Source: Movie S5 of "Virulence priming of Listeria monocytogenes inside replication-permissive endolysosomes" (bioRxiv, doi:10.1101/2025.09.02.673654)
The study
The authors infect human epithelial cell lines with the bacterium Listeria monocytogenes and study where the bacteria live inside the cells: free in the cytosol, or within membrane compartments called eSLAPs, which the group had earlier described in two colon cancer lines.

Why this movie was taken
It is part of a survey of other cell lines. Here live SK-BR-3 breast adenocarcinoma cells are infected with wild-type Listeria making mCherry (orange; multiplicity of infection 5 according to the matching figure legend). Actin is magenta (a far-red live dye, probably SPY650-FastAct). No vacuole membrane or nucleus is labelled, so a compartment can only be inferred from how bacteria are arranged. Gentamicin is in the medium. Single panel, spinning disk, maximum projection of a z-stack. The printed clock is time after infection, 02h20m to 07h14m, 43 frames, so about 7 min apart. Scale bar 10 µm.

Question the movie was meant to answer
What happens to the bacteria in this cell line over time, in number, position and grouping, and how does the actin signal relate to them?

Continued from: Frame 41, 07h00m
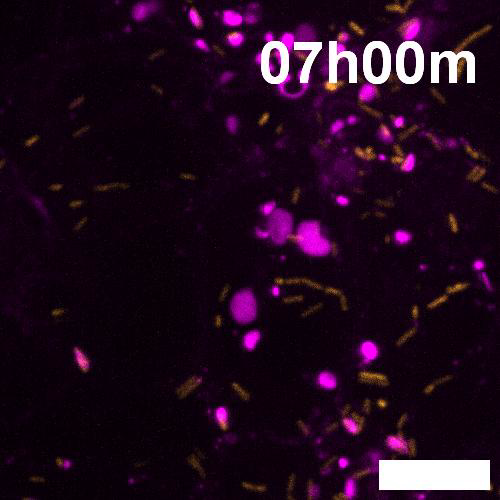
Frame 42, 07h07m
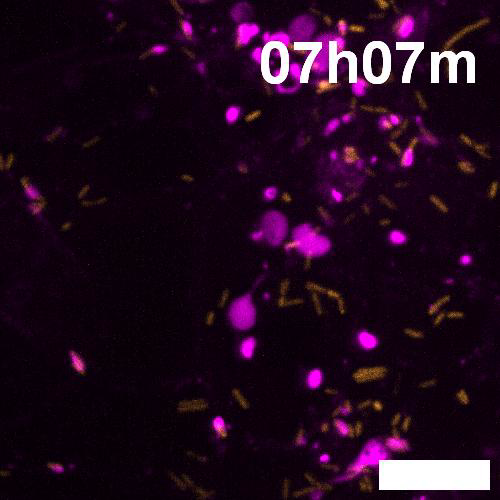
The central *Listeria* chain breaks up, so it was a weakly held file rather than a stable filament. A gap of about 2 µm opens along it: two rods meet at a right angle on one side, while a bent chain of about 3.5 µm, joined by another rod, remains on the other. The recently separated units on the right also splay apart. All stay uncoated, as expected of daughters or neighbours losing contact.

By contrast, the lower-right bundle stays packed, about 3 µm long and actin-free, and the parallel pair below the centre, probably the former lower-left pair, turns without separating. The upper-centre packet is still a compact body about 1.5 µm across. Adhesion or tight confinement remains possible, but none of the three is visibly enlarging as a replicating vacuole should.

The oval actin body shows a pointed tip and strand again, so its tether had faded rather than broken. Near the lower edge, the host builds or unfolds a broad actin body with a tapered arm, without a bacterium leading it.

Rods now flank an actin patch along the far-left fold, probably a chance encounter. The left unit barely moves. Bacteria number about seventy-five to eighty, without tails.

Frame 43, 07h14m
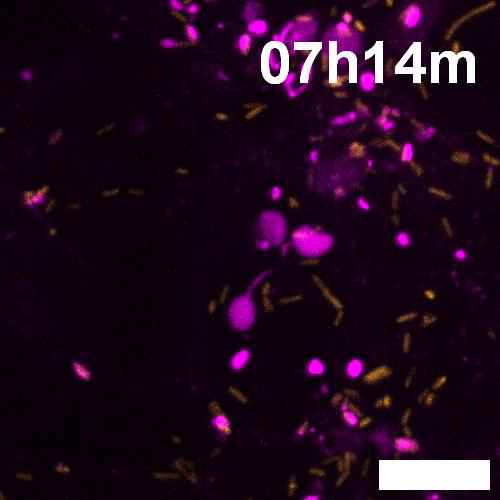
Most *Listeria* in these SK-BR-3 cells are still regrouping as loose rods, while the few groups that hold together are not expanding. The central right-angle pair pulls apart, while the nearby bent chain straightens to about 5 µm, perhaps by taking in the rod beside it. The parallel pair below the centre is no longer in its old place; a double-width bare unit about 2 µm away, now abutting an actin-positive bacterium, is probably that pair. The upper-centre packet stays compact at about 1.5 µm. The lower-right bundle turns but stays packed. An actin body drifts about 2-3 µm to its edge without coating it, so confinement or adhesion remains possible.

The host's broad tapered actin body fades to a diffuse haze, probably by disassembling or leaving the volume. The actin-positive bacterium beside it keeps its signal, favouring real association, but has no tail. The left unit shifts only about 1 µm.

Over the movie, bacteria rise about fivefold, to seventy-five to eighty, by division and perhaps arrival. Up to about a quarter now overlap actin, though roughly half of those overlaps would be expected by chance. Most end dispersed and actin-free, suggesting limited or undetected ActA-driven actin assembly, though some may be vacuolar or outside cells.

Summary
In these SK-BR-3 cultures, one compact *Listeria* packet grows and then bursts apart, while most bacteria multiply as dispersed rods. At 02h20m the central packet is an actin-free body about 1.5 µm across. Its projected area about doubles by 03h30m, as it rounds to about 2.1 µm. At 03h37m it opens into about five rods, which scatter by 03h44m and stay uncoated. This is the sequence expected of an eSLAP. Across the field, about fifteen bacteria become roughly forty by 03h44m, fifty by 04h19m and seventy-five to eighty by 07h14m, through division and perhaps arrival.

A few other groups hold together without enlarging: a right-hand packet from 03h58m, probably to the end; a bright upper bundle, partly hidden late on; a lower-left pair from 05h01m; and a lower-right bundle from about 06h25m. Central rods repeatedly form chains that break (07h07m).

Known ActA activity recruits Arp2/3 in the cytosol. Actin overlap rises from almost none to about fifteen bacterial objects late on, though roughly half would be expected by chance. One unit carries actin from about 02h48m and loses it between 04h54m and 05h01m; one at the left keeps a full or partial coat from about 04h40m. No lasting tail forms. Host actin strengthens, folds and rounds into smooth, sometimes tethered bodies, usually without visible bacteria.

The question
Bacterial number clearly rises about fivefold, though these are estimates from a projection (compare 02h20m with 07h14m). Bacteria end mainly as scattered rods, pairs and short chains. The central packet (02h20m-03h44m) is the best candidate for a compartment: it alone grows, rounds, stays actin-free and then releases rods. In LoVo cells eSLAPs grow and rupture in this way (PMC7580998), the authors' MCF-7 movie shows compact bodies scattering over similar times, and the authors' caption describes an eSLAP in this movie. Without a membrane marker, confinement is inferred, not seen. The other groups could be adhering or confined; the lower-left pair carried actin earlier, so it has probably met the cytosol. Most bacteria lack actin. Some contacts prove to be superposition (05h29m, 06h25m), while the left unit's coat persists (05h50m, 06h32m, 07h14m). Other rods cannot be sorted into cytosolic, vacuolar and extracellular.

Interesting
1. Only one compact group behaves like a replicating vacuole. The central packet grows and opens within about 80 min, whereas the right-hand packet turns and tumbles for about three hours with little change in size. Compactness alone therefore does not identify an eSLAP. Confidence is fairly high for the contrast, lower for the membrane and for following the right-hand packet after 06h25m. Galectin or LC3 reporters with a cytosol-exposure marker would test it.

2. Net increase slows. The count roughly triples in the first two hours, then grows only about 1.5-fold in three. Cytosolic doubling in LoVo cells is about 100 min (PMC7580998), so the early rise probably includes arrivals, and the later one slower division, death or departure. Confidence is moderate, because projection counting is rough. Lineage tracking in larger fields with a viability reporter and inside/outside staining would test it.

3. Actin coats persist or vanish without tails. The left unit, probably one coated and one bare rod, makes one slow move of about 3.5 µm (06h39m-06h53m), while another unit loses its coat within about 7 min. Motile *Listeria* elsewhere move near 0.1 µm/s (PMC2699634), which would cross most of this field between frames, so fast movers could be missed. Confidence in the lasting association is fairly high, but low for propulsion. Faster imaging with labelled ActA and Arp2/3, plus an ActA mutant, would test it.

4. Host actin forms smooth rounded bodies. Folds become bodies several micrometres wide, one with a tether visible intermittently until the end. Bright, compact actin bodies also accumulate in the authors' HCT 116 movie, so they are not peculiar to this line. They may be blebs or retracted protrusions, perhaps from stress. Confidence in the remodelling is high, but low that infection causes it. Uninfected, dye-loaded controls with membrane and death markers would test it.

